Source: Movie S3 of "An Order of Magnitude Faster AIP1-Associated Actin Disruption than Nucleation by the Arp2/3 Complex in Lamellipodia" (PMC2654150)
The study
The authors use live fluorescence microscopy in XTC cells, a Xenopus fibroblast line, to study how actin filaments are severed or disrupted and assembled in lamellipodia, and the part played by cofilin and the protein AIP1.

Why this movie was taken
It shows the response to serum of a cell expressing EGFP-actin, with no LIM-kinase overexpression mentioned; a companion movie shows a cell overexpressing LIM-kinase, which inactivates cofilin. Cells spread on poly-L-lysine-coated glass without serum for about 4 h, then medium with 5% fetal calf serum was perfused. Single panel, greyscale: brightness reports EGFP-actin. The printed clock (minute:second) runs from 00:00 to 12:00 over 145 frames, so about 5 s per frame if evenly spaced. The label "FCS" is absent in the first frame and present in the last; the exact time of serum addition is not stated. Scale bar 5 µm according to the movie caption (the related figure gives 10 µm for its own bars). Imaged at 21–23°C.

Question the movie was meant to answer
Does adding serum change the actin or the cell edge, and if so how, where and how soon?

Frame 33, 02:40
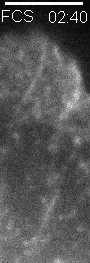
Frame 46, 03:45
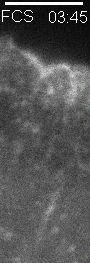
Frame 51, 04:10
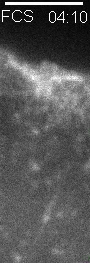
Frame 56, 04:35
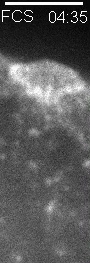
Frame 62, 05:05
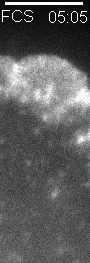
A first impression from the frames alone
The serum-rebuilt sheet is denser but shallower at similar flow speed, suggesting both faster assembly and faster loss. Seen and estimated in the notes: the starved band deepens to about 5.5 µm, while the rebuilt band is mostly 2.5-4 µm deep, about 1.5 times brighter, with flow still mostly 1.5-2 µm/min. Inference: residence time (depth divided by flow) falls from about 3 min to roughly 1.5-2 min, while filament influx (density times flow) rises. Brightness times depth stays in a similar range, so serum may redistribute and speed up a limited filament pool more than enlarge it. This bears on the cofilin/AIP1 question because loss would have to accelerate with assembly. Caveats: the starved band was not at steady state, EGFP-actin includes monomer, thickness can change, and focus changed at perfusion.

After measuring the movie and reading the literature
Serum makes actin denser, not clearly shorter-lived
In the one cell filmed, serum made the edge's actin sheet about twice as dense and a third shallower at similar flow speed, but once the edge's advance before serum is allowed for, the actin's stay in the sheet fell by only about a fifth, and not in every part of the edge.

What cannot be settled comes first. Faster loss per filament needs single-molecule lifetimes before and after serum, a volume marker, a second cell and a steady starved band. None is available, so the mechanism is untested, and everything below is one strip of edge in one cell (1 of 1 normal serum movie).

Seen: before serum a dim lamellipodium deepens from 3.5 to about 5.7 µm; afterwards the sheet folds back and a brighter one grows, settling at 3.1-3.9 µm. Actin above the inner-cell level roughly doubles. Flow is 1.7-1.9 µm/min before, up to 2.2 in the rebuilt sheet, then 1.65-1.75. One supporting statement fails: brightness times depth is flat only when the inner-cell baseline is left in. Without it, band actin rises about 1.6-fold, so this is not a fixed pool being reshuffled.

The step to 'stay falls from 3 to 1.5-2 minutes' is overstated. Before serum the edge advanced 0.75-1.0 µm/min while the network flowed rearward, so actin at the rear was born where the edge used to be. Depth over flow gives 2.8 min before and 1.7-2.0 after; a simulated sheet of unchanging lifetime on the same edge path also shows a fall, from 2.3-2.5 to 1.7-2.1. Following birth cohorts with flow measured at each depth gives 2.0 min before and 1.50-1.75 in five of five serum cohorts.

So a fall of about a fifth remains in the pooled data, and no single lifetime fits all depths. Against it: only 7 of 11 columns show the fall and 4 of 11, on the left, show the reverse; amount over influx does not fall, 1.42-1.51 against 1.43-1.86 min; slower assumed flow brings late serum ages to 1.9-2.4 min. For it: loss per actin rises from about 0.5 to 0.53-0.73 per min, and the six-frame stall before serum gives an amount/influx of 2.9 min, though with unsteady focus. Influx rises about 1.5-fold, except at the end of the movie where it is back to 184 from 156-182 before. Cause of any change, including cofilin or AIP1, is inference: the LIM-kinase cell simply lacks a moving band.

The source paper reports the brightness and flow rises, and Figure 7A shows the shallower, brighter band; the passages read do not mention depth or residence. Figures 6, 8 and S1 do not show this experiment. The nearest opened paper already shows assembly and disassembly rising together after stimulation of starved PtK1 cells. What is left as new is a single, modest example.

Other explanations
1. Filament loss truly accelerated (first reader). For: pooled age falls about 12-25%, rear boundary lies further forward, loss per actin up 1.1-1.5x. Against: 4 of 11 columns go the other way; M/J does not fall; with uniformly slower flow (0.85) late serum ages reach 1.9-2.4 min and starved ages are mostly censored; f86-94 half-age reaches 1.75. 0.3.
2. Fixed lifetime, depth set by edge movement alone. For: reproduces much of the naive fall. Against: 1.75 min predicts starved depth 4.5-4.7 against 5.4-5.8 µm; 2.1 min predicts 5.4 at f79 against 3.9. 0.25.
3. Thickness contributes to brightness. No volume marker, so open. Focus alone is unlikely, since later frames are sharp. 0.3 as contributor.
4. Fixed filament pool redistributed. Against: band actin up about 1.6x. The lamella minimum falls 65 to 55, which bleaching or monomer draw-down could both give. 0.1.
5. Rear boundary set by position rather than filament age. For: plateau then sharp drop along the flow. Untested. 0.35 as contributor. Rivals overlap.

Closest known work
Nearest opened: PMC3410878 (passages): starved PtK1 cells given H2O2; speckle maps (n = 14 cells) show stronger edge polymerisation beside rapid depolymerisation, flow 1.1 to 1.75 µm/min, with more active cofilin. Same: stimulus after starvation raises assembly and loss together. Differs: H2O2, faster flow, wider fast-flow band. Left as new here: only that one serum-treated XTC cell got a denser, shallower band at near-constant flow.
PMC2654150 (passages): same movie; density and flow increase, need for cofilin; no depth or lifetime in the passages read.
PMC4213442 (passages): lamellipodium width as readout of net loss and speed, at checked steady state, which the starved band here lacks.
PMC9252579 (passages): XTC model relating depth (50% point) to severing and depolymerisation.
PMC6417862, PMC12517506, PMC2652108: abstracts only.

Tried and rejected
Plain patch correlation near the tip (zero-lag lock; replaced by temporal high-pass). Uniform-flow cohorts (1.75-1.83 before, 1.42-1.58 after, born f6-14 censored at 1.8 min), replaced by depth-resolved flow. f64-72 at low thresholds (ages 2.3-2.6, catches the ruffle remnant, against my reading). f20-24 ages, 60-92% censored or worse. M/J of 2.9 min at f24-30: a six-frame stall with focus wobble; it would favour faster loss and is set aside for that reason, not hidden. M/J as a pure residence time: the starved band was still growing (46 a.u./min). Lifetime in Movie S4: no moving band.

